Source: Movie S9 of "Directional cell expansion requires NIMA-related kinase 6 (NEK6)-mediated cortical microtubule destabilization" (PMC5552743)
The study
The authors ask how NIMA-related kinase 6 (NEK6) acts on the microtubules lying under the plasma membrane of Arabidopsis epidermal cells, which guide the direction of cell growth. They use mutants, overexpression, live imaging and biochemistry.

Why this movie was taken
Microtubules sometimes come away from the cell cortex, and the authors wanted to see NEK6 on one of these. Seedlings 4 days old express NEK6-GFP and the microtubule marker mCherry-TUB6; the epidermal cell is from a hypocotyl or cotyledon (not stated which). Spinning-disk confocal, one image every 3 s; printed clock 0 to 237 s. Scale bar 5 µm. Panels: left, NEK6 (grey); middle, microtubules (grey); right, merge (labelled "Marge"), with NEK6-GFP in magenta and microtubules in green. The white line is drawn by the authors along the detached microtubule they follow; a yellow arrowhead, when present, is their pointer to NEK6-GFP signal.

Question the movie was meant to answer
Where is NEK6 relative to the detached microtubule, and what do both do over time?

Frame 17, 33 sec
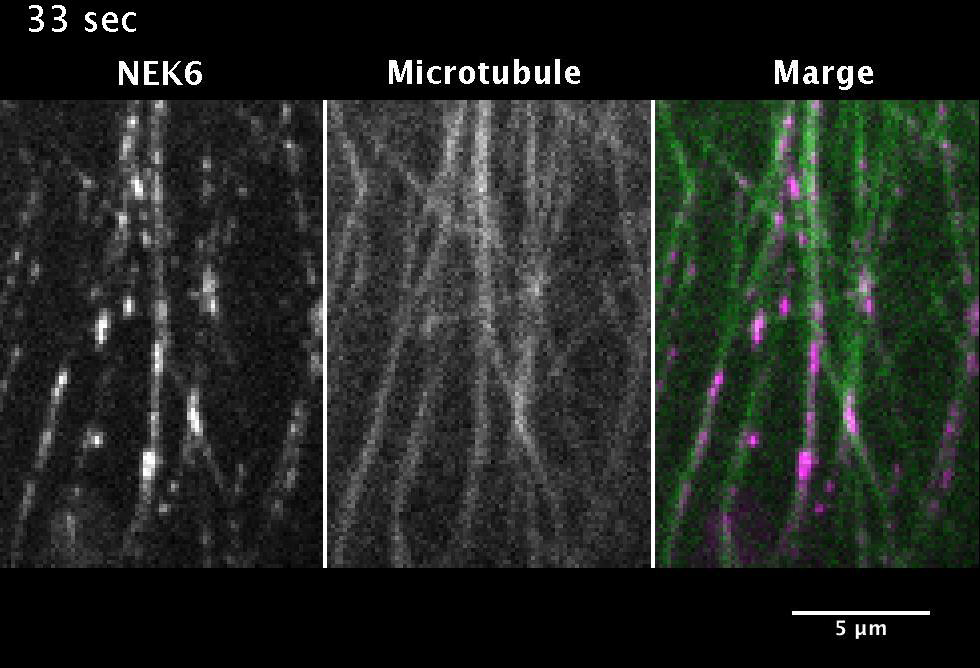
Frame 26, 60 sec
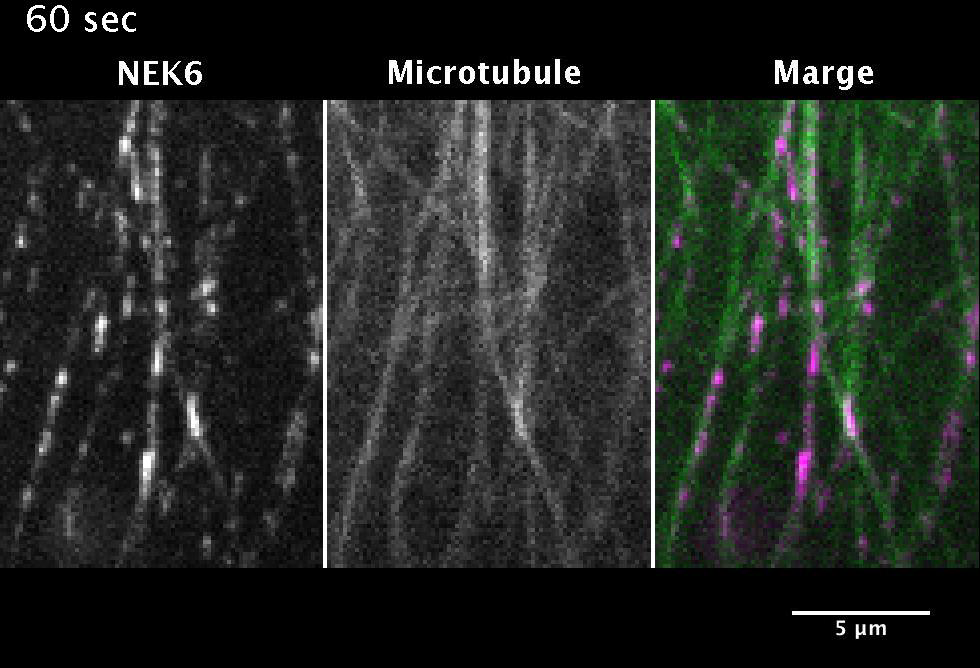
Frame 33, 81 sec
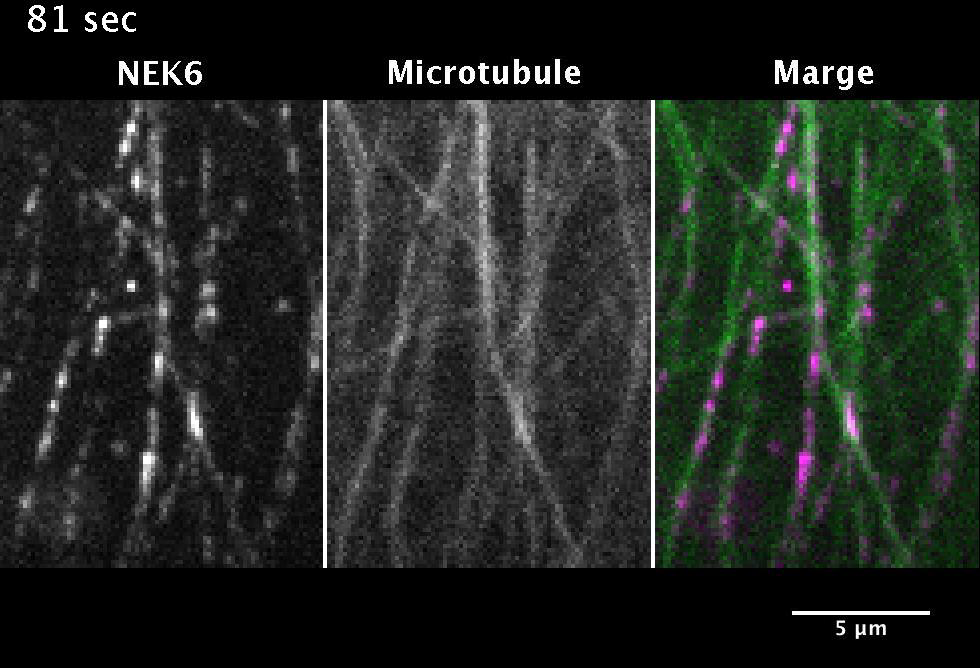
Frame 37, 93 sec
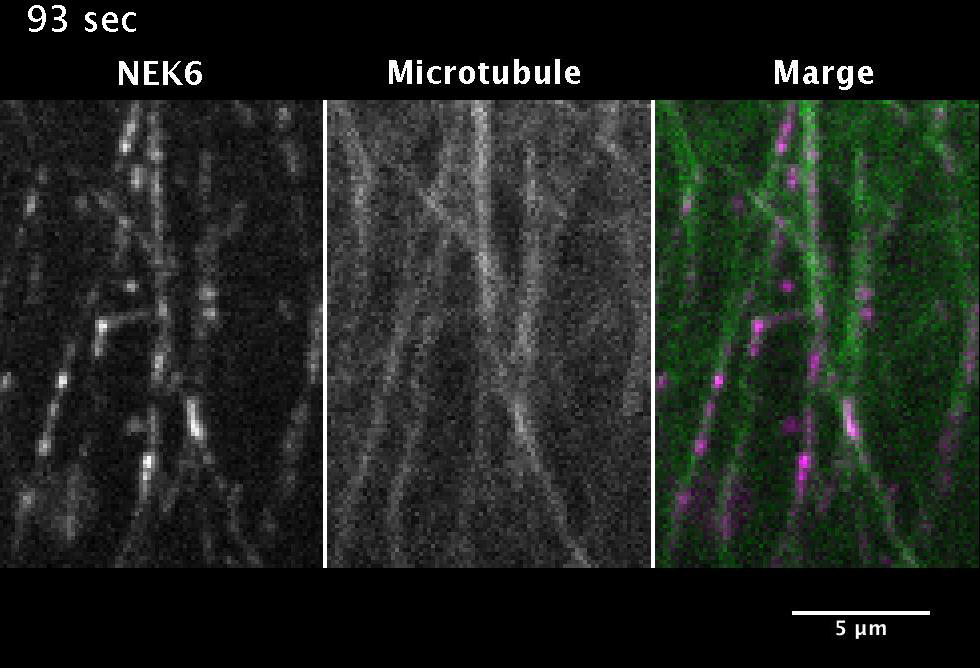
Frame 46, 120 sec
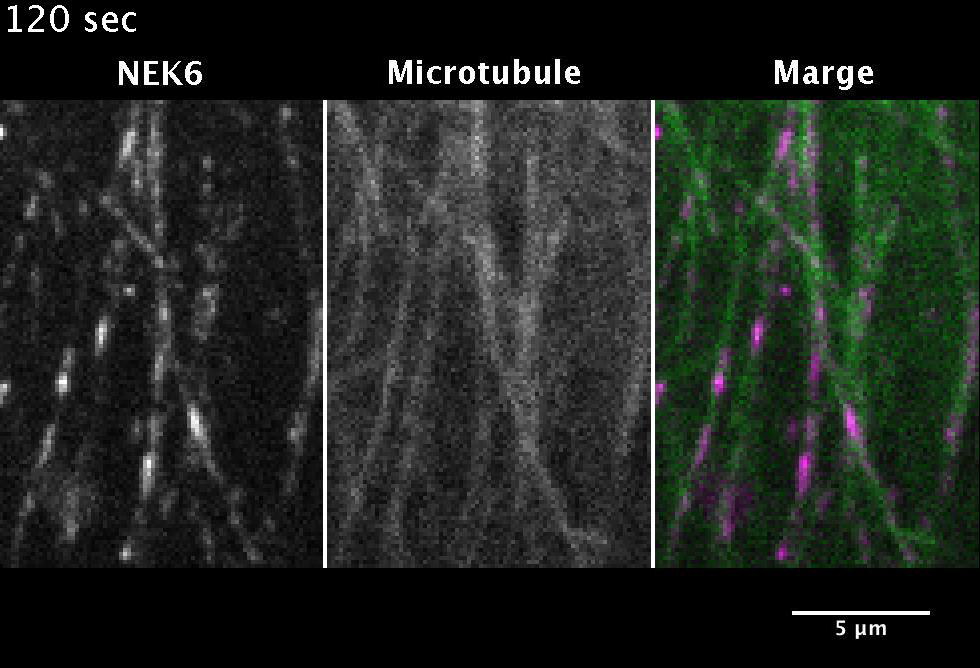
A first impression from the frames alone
NEK6 goes from a line along a bent stray microtubule to a compact spot as that link breaks and retracts. Seen: from 75 s a thin, nearly transverse NEK6 line joins the cluster to the central track over a faint microtubule. It is complete at 93 s, opens beside the cluster at 96 s, is one compact spot nearer the track at 99 s and is gone by 102 s. Known: the authors place NEK6 at shrinking ends. Inference: lattice-bound NEK6 may be swept up by a shrinking end, so prior lattice loading would supply the end pool. Release or severing at the bend could start the retraction. The tip is not resolved, and elastic recoil of a released strand onto the track would look similar.

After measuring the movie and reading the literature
NEK6 line becomes spot as microtubule link disappears
In one event, a NEK6-coated stretch of a stray plant microtubule disappeared over about nine seconds from one end towards a neighbouring track, and its NEK6 line became a small spot on the way; where that spot's NEK6 came from, and what broke the stretch, were not tested.

What could not be tested comes first. There is no severing marker, mutant or sub-second imaging, and the microtubule tip is not resolved. The conservation test that a sweeping end requires came out mostly against simple sweeping.

NEK6 helps remove misplaced cortical microtubules in Arabidopsis, and the authors place it at shrinking ends. The first reader noticed a thin NEK6 line joining a cluster to the central track that became a spot and vanished. This is real, in one event. At 93 s NEK6 lies along the whole link; by 96 s the stretch beside the cluster is emptying; by 99 s a compact spot dominates; by 105 s nothing is left. The left segment falls 624, 394, 165 while the middle goes 489, 664, 646, then 72, with a background SD near 40. Neighbouring structures are steady.

In the microtubule channel the link appears to belong to a longer transverse microtubule that extended leftward past the cluster. When the link goes, signal beyond the left tracks stays for at least 50 s. If that is the same microtubule, an ordinary tip catastrophe is unlikely and a break near the left crossovers, then shrinkage, fits best. Two facts weaken this: the extension, about 3 µm/min, is slower than the paper's growth rates, and bundles hide both continuity and the cut. The cause of the break is untested.

Sweeping is only partly supported. The middle gains a third of what the left loses between 93 and 99 s, and nothing in the second half of that interval. Total NEK6 rose just before the break. In Movie S6, one of three tracked ends condensed from a NEK6 patch, but none of the three clearly brightened while consuming lattice. In this movie a second NEK6 line faded without a retracting spot. Exchange with the cytosol explains the data about as well. Recoil is unlikely, since the middle ridge moves only 2 px, but other windows shift about 3 px at 99 s.

The paper already has lattice, intersection and shrinking-end NEK6, and, separately and without NEK6 imaging, severing of detached microtubules. Its Fig. 5l, which shows this experiment, follows another strand. Loss of the lagging half after crossover severing is established for katanin. What is left as new is one instance where these appear together.

The lost stretch carried NEK6 and the surviving one had little, but the two baselines differ and n is one. That is a lead only.

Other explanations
1. Fresh recruitment or exchange with the cytosol, lattice NEK6 simply released (about 35%). For: only one third of the loss is recovered, no gain 96-99 s, signal rising just before the break, flat S6 spot. Against: total link signal falls after 93 s.
2. Separate NEK6 particle running along the link (about 10-15%). For: authors report particle transfer. Against: the line empties behind the spot and the nearby particle stays put.
3. Recoil or folding onto the track (about 10%). For: 3 s sampling; at f39 the right-window ridge reads 316.2 against 313.5 at f37 and the left window 316.0 against 319.5, shifts of about 3 px (0.1 µm), though the left window is then nearly empty. Against: the middle ridge moves only 2 px and the right segment keeps its signal until the spot reaches it.
4. The distal piece is a different microtubule, or came into focus rather than grew (about 30%). For: 3 µm/min is slower than the growth rates in the paper (5.6±1.3 in Fig. 5h; 8.02±1.57 in Table S2), crossing tracks hide continuity, and focus changes. Against: stepwise leftward extension in the kymograph. If true, ordinary tip catastrophe is back.
5. Ordinary catastrophe with the same distal microtubule (about 5%). Against: distal signal persists.
6. Minus-end loss or focus loss (each under 5%). Against: left-to-right clearing; stable neighbours.

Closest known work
Nearest, opened: PMC5552743 (source). Same protein, lattice and shrinking-end localisation, and severing of detached microtubules at intersections (without NEK6 imaging). Left as new: one instance in which the NEK6 line-to-spot change and the disappearance of a link with a surviving distal piece are seen together.
PMC10095862 (opened), katanin review: severing of the crossing microtubule at crossovers, and the lagging half mostly depolymerises from the exposed plus end. Same geometry; NEK6 not in the passages returned.
PMC13714603 (opened): summarises NEK6 on cortical microtubules; no passage on shrinking ends was returned.
Abstracts only: PMC4821239 (Dam1 rings), PMC5940359 (NDC80 multivalency) as tracking of shortening ends by other proteins; PMC8211667 (katanin recruitment).

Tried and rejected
Upper diagonal NEK6 line in S9 (f39-70) as a repeat: it fades into spots with no clean retracting end, a count against. Three S6 ends, spot brightness against distance: descending one falls 3610 to about 2200 and recovers at the crossing track; ascending one flat; right-hand one rises only where it merges with a bright bundle, so 0 of 3 support growth by collection. Conservation at the central track after 102 s: too variable (58-67 units). Exact cut site: hidden by crossing bundles; the window between the tracks (x 68-92) also falls, 17.8 to 4.6, at f38-41, so the cut could lie left of the NEK6 cluster. Measured shrinkage of about 9 µm/min is below the paper's mean of 16.8±4.7 for fast plus ends and rests on one frame pair.

